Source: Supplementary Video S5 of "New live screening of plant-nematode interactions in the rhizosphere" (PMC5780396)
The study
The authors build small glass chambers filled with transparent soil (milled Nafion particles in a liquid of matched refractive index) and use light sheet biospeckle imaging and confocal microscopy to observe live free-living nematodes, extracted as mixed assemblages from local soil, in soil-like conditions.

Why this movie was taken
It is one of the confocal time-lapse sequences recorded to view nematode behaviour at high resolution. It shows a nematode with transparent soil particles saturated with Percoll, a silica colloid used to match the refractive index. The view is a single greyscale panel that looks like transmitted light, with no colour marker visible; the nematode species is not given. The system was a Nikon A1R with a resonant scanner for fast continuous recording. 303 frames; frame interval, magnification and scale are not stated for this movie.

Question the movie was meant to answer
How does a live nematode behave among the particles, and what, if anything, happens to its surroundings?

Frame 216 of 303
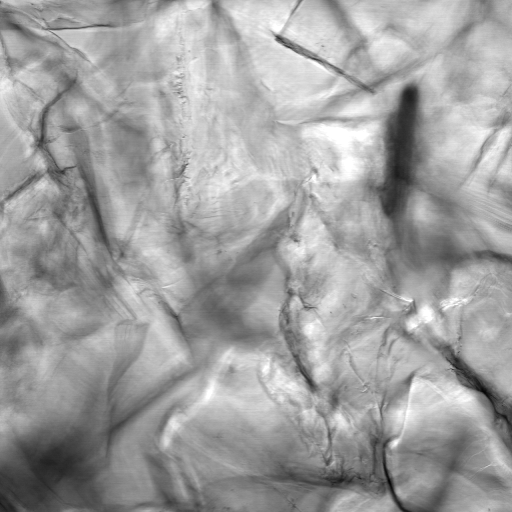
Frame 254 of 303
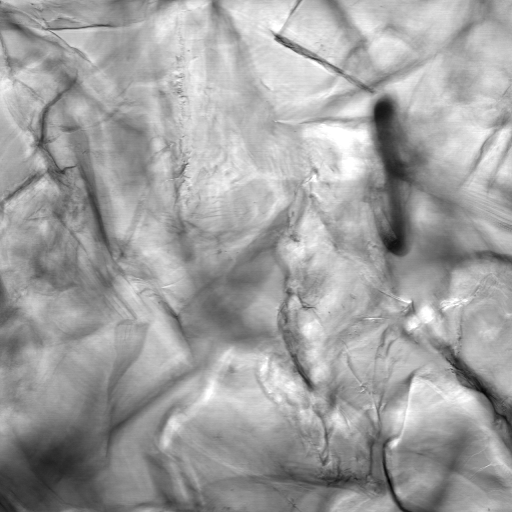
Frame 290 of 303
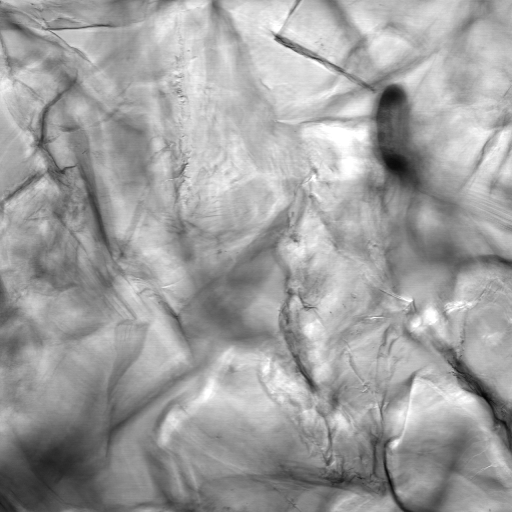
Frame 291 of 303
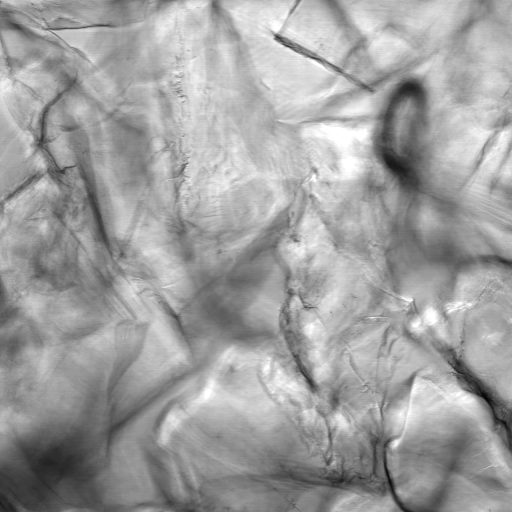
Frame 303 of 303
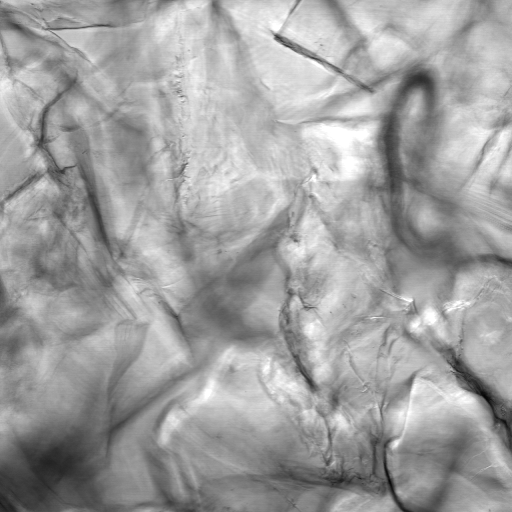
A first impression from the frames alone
Possible crawling inside a stationary coil: one end is drawn in while a deep limb appears elsewhere. The hooked tapering end shortens steadily into the coil while the top bend stays in nearly the same place. Near the end of the withdrawal a faint limb appears beside the grain, which is shoved at 289, and that limb sharpens into a long curve by 303. Body disappearing at one site and appearing at another, through a fixed bend, is what sliding along its own track would produce. That differs from the earlier bending in place. In established work, bends stay fixed in space while the body moves through them when resistance is high enough to limit sideways slip. It would mean the worm gained useful grip only once packed against the grains. Tilting into depth is the main alternative.

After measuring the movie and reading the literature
Marks slide along a briefly held worm coil
In one worm, a mark on one side of a coil travels down while the coil's outline stays almost still, so its body may be sliding through the bend, but only 3 of 6 tracked marks moved this way and the vanishing end and appearing limb could not be shown to be the same length of body.

A nematode that cannot slip sideways follows its own track: bends stay put and the body flows through them. The first reader suspected this in a coil packed against grains, because one end is drawn in while a limb appears elsewhere. The decisive tests are marks passing the top bend, and equal loss and gain of length. Neither could be completed: the bend is too dark, the far limb is blurred, and there is one focal plane.

What could be tested is the near side of the coil, in one worm. Its outline is almost fixed at 279-290. One mark on its edge travels from y=116 to 136, mostly after 283. Kymographs agree: 4 of 4 positions across the limb exceed a shuffled null at 284-290, and 5 of 5 give +2.7 to +2.8 px per frame at 283-289. That burst is the best evidence for sliding. The wider record is mixed. Only 3 of 6 tracked marks moved down, one of them with a jump back; three stayed put or moved slightly up. Slopes at 258-269 did not exceed the null at any of 4 positions, the middle and right paths gave no consistent flow, and static controls shared one sign at 278-284, though below the null. Rolling or moving gut contents remains possible.

The 'in here, out there' link is weak. What is drawn up is at first a fold whose apex climbs. Most of the climb is over by 276-279, before the fastest slide; then the stub fades in place. The deep limb darkens over about 40 px in three frames, some five times faster than the marks, so swinging or tilting into focus must contribute. Its long curve sharpens only after the coil opens at 291.

The claim of useful grip only once packed is not supported. Similar slopes appear earlier, at 157-164, and reversed ones at 292-303, although limb movement may contribute to both. No net progress is shown.

The grain shove is real but is one event: about 2 px between 288 and 289, lasting, while the left field stays still. It coincides with the fastest slide and the deep limb's arrival; cause is inferred.

I found no account of gait or sliding in the paper's passages, Figs 6 and 7, or its supplement. Pushing off solid contacts to reduce slip is known from post arrays (PMC2430527). One of three independent other movies shows a worm coiled on a grain, but sliding was not measured there. What remains is one modest, partly supported case of known mechanics.

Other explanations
(a) Tilt or defocus explains both ends and no axial sliding occurs (about 25%). For: the stub fades in place at 279-288 and the deep limb appears too fast for sliding. Against: the 20 px mark track in a held outline.
(b) Rolling about the long axis, gut contents or a contraction moving inside a still body (about 20%). For: 3 of 6 marks, including interior texture at 280-290, stay put or move the other way. Against: at 283-289 five offsets across the limb share one slope.
(c) Drift, duplicated frames or noise (about 5%). No duplicate frames; the left field is stable to about 0.1 px over 254-303. The shuffled null is weak: it also passes at 79-104 with mixed signs.

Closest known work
Nearest opened: PMC2430527 (by keyword). C. elegans on agar moves with little slip, each segment following the one ahead; in liquid it slips; posts at about half a wavelength let it push off and advance with minimal slip. Same: solid contacts in liquid can turn bending into axial sliding. Different, and all that is left as new: an unidentified soil worm in a 3D coil among loose grains, one burst, no net progress shown. PMC4277086 (opened by keyword): external load changes bending wavelength and frequency; no coil or grains. PMC8526626 and PMC6811592 (abstracts only): friction in 3D limbless gaits; burrowing in gel. Further searches gave nothing closer in titles and abstracts.

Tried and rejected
Dense template matching: positive on the left limb but biased to zero by its fixed outline, near zero on the middle/right box. Wide-window slopes: left limb 0/4 above null at 258-269. Right-limb flow: not established. First path for the 79-104 coil missed the worm; on the limb, signs were mixed, so no slide is claimed. Slopes at 150-158 and 165-175 mixed. No static-control slopes were run alongside; those in a check are the only ones. The deep-limb box before 270 is contaminated by the lower limb.

